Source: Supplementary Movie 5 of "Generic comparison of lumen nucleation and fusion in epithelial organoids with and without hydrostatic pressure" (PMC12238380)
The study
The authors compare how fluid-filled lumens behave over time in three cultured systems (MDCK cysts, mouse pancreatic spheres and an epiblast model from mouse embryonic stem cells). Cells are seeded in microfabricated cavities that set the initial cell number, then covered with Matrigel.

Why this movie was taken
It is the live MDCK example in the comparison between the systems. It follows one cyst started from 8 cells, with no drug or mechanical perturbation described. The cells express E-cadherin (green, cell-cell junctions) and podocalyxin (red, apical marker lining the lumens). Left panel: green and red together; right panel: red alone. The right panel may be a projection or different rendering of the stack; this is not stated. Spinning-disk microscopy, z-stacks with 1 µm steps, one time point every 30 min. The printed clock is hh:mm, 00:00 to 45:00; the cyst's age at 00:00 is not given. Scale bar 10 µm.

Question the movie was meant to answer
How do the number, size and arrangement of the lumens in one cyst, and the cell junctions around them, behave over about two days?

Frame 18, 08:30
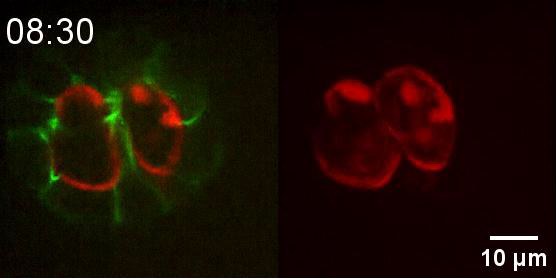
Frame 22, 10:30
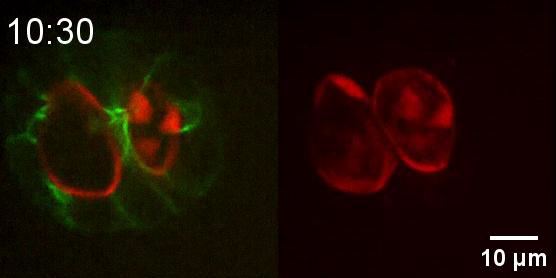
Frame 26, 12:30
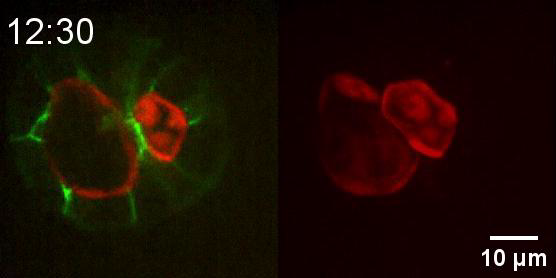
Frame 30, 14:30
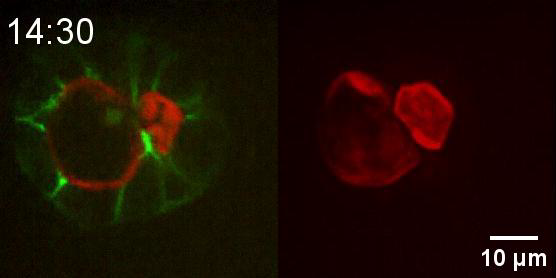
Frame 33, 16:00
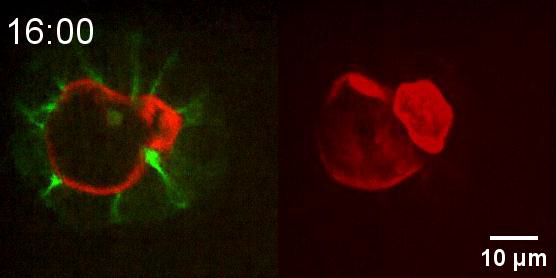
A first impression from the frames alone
One of two similar-sized lumens collapses before fusion while its neighbour expands in the same half hour. Seen: the second lumen's full podocalyxin outline grows until about 10:30, then contracts with its section. Loss is fastest around 12:00-12:30, just as the merged lumen's section expands and its rim dims. The E-cadherin band between them is still strong. Established: a smaller or higher-tension cavity can empty into a larger one if a hydraulic path exists, but tight junctions usually seal apical lumens. Inference: a leak through or around the partition could precede visible opening, so drainage would come first and fusion of apical surfaces hours later. The two lumens were not very different in size, so a tension difference or a local seal failure may matter more than size. Compression of the second lumen is an alternative.

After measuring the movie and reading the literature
One lumen empties as its neighbour fills
In this one kidney-cell cyst, one of two fluid-filled cavities shrank over about four hours and its neighbour swelled during the fastest part of that shrinkage, about half an hour to an hour before a gap in the wall between them was clearly visible in the imaged plane; the paper already plots this opposite change.

The tests that would settle the mechanism could not be run. The movie gives one green plane and one red projection: no three-dimensional volumes, no tight-junction marker, no fluid tracer. What follows concerns one event in one cyst.

A cyst of kidney epithelial cells holds two large apical cavities separated by an E-cadherin-rich wall. The second cavity's projected outline shrinks from about 280 to 118 square micrometres between 10:30 and 14:30, fastest at 12:00-12:30. Podocalyxin over it doubles in mean while its sum falls by about a quarter, as expected if membrane crowds while fluid leaves. In the fastest half hour the merged cavity's section grows from 287 to 336 square micrometres, and an independent contour shows the same step. The observation stands.

The coupling is narrower than it first looks. Sphere estimates match for 11:30-13:00, but at 10:30-11:30 both cavities shrink, and after 13:00 the merged section falls again. Over the full four hours the estimated sum drops by about 27%. Part of this may be the error of mixing a section with a projection; part may be fluid lost elsewhere. The claimed rim dimming is not supported as a paired event.

The wall looks continuous at 12:00. At 12:30 its upper end is dim but no dimmer than thin spots seen earlier. At 13:00 the gap is clear, and it widens over the next hours. So fusion does not wait until 16:00. Most emptying still comes before the clear gap, but an opening in another plane would look the same.

The most likely explanation is ordinary fusion: the smaller, higher-pressure cavity empties into the larger near one edge of the wall, which then unzips (about 60%). Loss to the outside or reabsorption is the main rival (about 20%); seepage across a closed wall is less likely (about 12%).

The source paper already reports the opposite change in its text and plots it in Fig. 4c, very probably for this cyst, since the length of the trace implies fusion at about 13:30 (inference). Supplementary Fig. 4 shows it in two further MDCK cysts. Supplementary Fig. 6 shows higher pressure in the smaller cavity in six of six cysts. In the review file a referee asked why the neighbour shrinks and the authors answered with Young-Laplace pressure. Coarsening theory covers the general idea.

What is left is small and untested: whether fluid crosses before the junction opens. The other movies opened cannot decide it: the pancreatic cyst turns and refocuses, and the rest are a simulation and a nucleation movie.

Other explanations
1) Fluid loss to the outside or reabsorption, with the neighbour growing or changing section independently: about 20%; favoured by the non-conserved sum and the joint fall at 10:30-11:30, disfavoured by the shared step at 12:00-12:30. Untested. 2) Leak into the neighbour through a still-closed wall, visible breach later (first reader): about 12%; the 30-60 min order fits in this plane, but an opening in another plane fits equally, and at 10:30-11:30 the neighbour did not grow. 3) Compression by the neighbour alone: about 4%; fluid still needs an outlet. 4) Plane or focus change: about 2% for the second lumen (projection shrinks, podocalyxin crowds), but it could account for part of the merged-section change; a plane shift at 08:00-08:30 looks likely. 5) Elongation in depth conserving volume: about 2%; depth is not visible.

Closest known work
PMC12238380 (source, opened): nearest; same opposite change, very probably same cyst, same pressure explanation. What is left: only the order of drainage and visible wall opening in one plane of one cyst. PMC8445475 (opened): theory of small lumens draining into large ones through intercellular bridges, with coalescence as a separate outcome; embryo microlumens, not MDCK. PMC13571819 (opened): review of lumen fusion by junction removal and of blastocyst coarsening. PMC8460836 (abstract only): MDCK lumen shape; no draining between lumens in the abstract.

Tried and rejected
Prior-guided merged-lumen contours crossed the partition and were discarded; hand polygons used. Union silhouette and cyst outline were too unstable for a whole-cyst budget. Search for a red gap beside the second lumen was inconclusive because its left edge is a bright crumpled mass. Small-lumen fusion at about 03:00-03:30 was viewed but not measured, so it is not counted as a repeat. My first version gave the volume match for 11:30-13:00 only and called 12:30 the start of the gap; both are narrowed here.

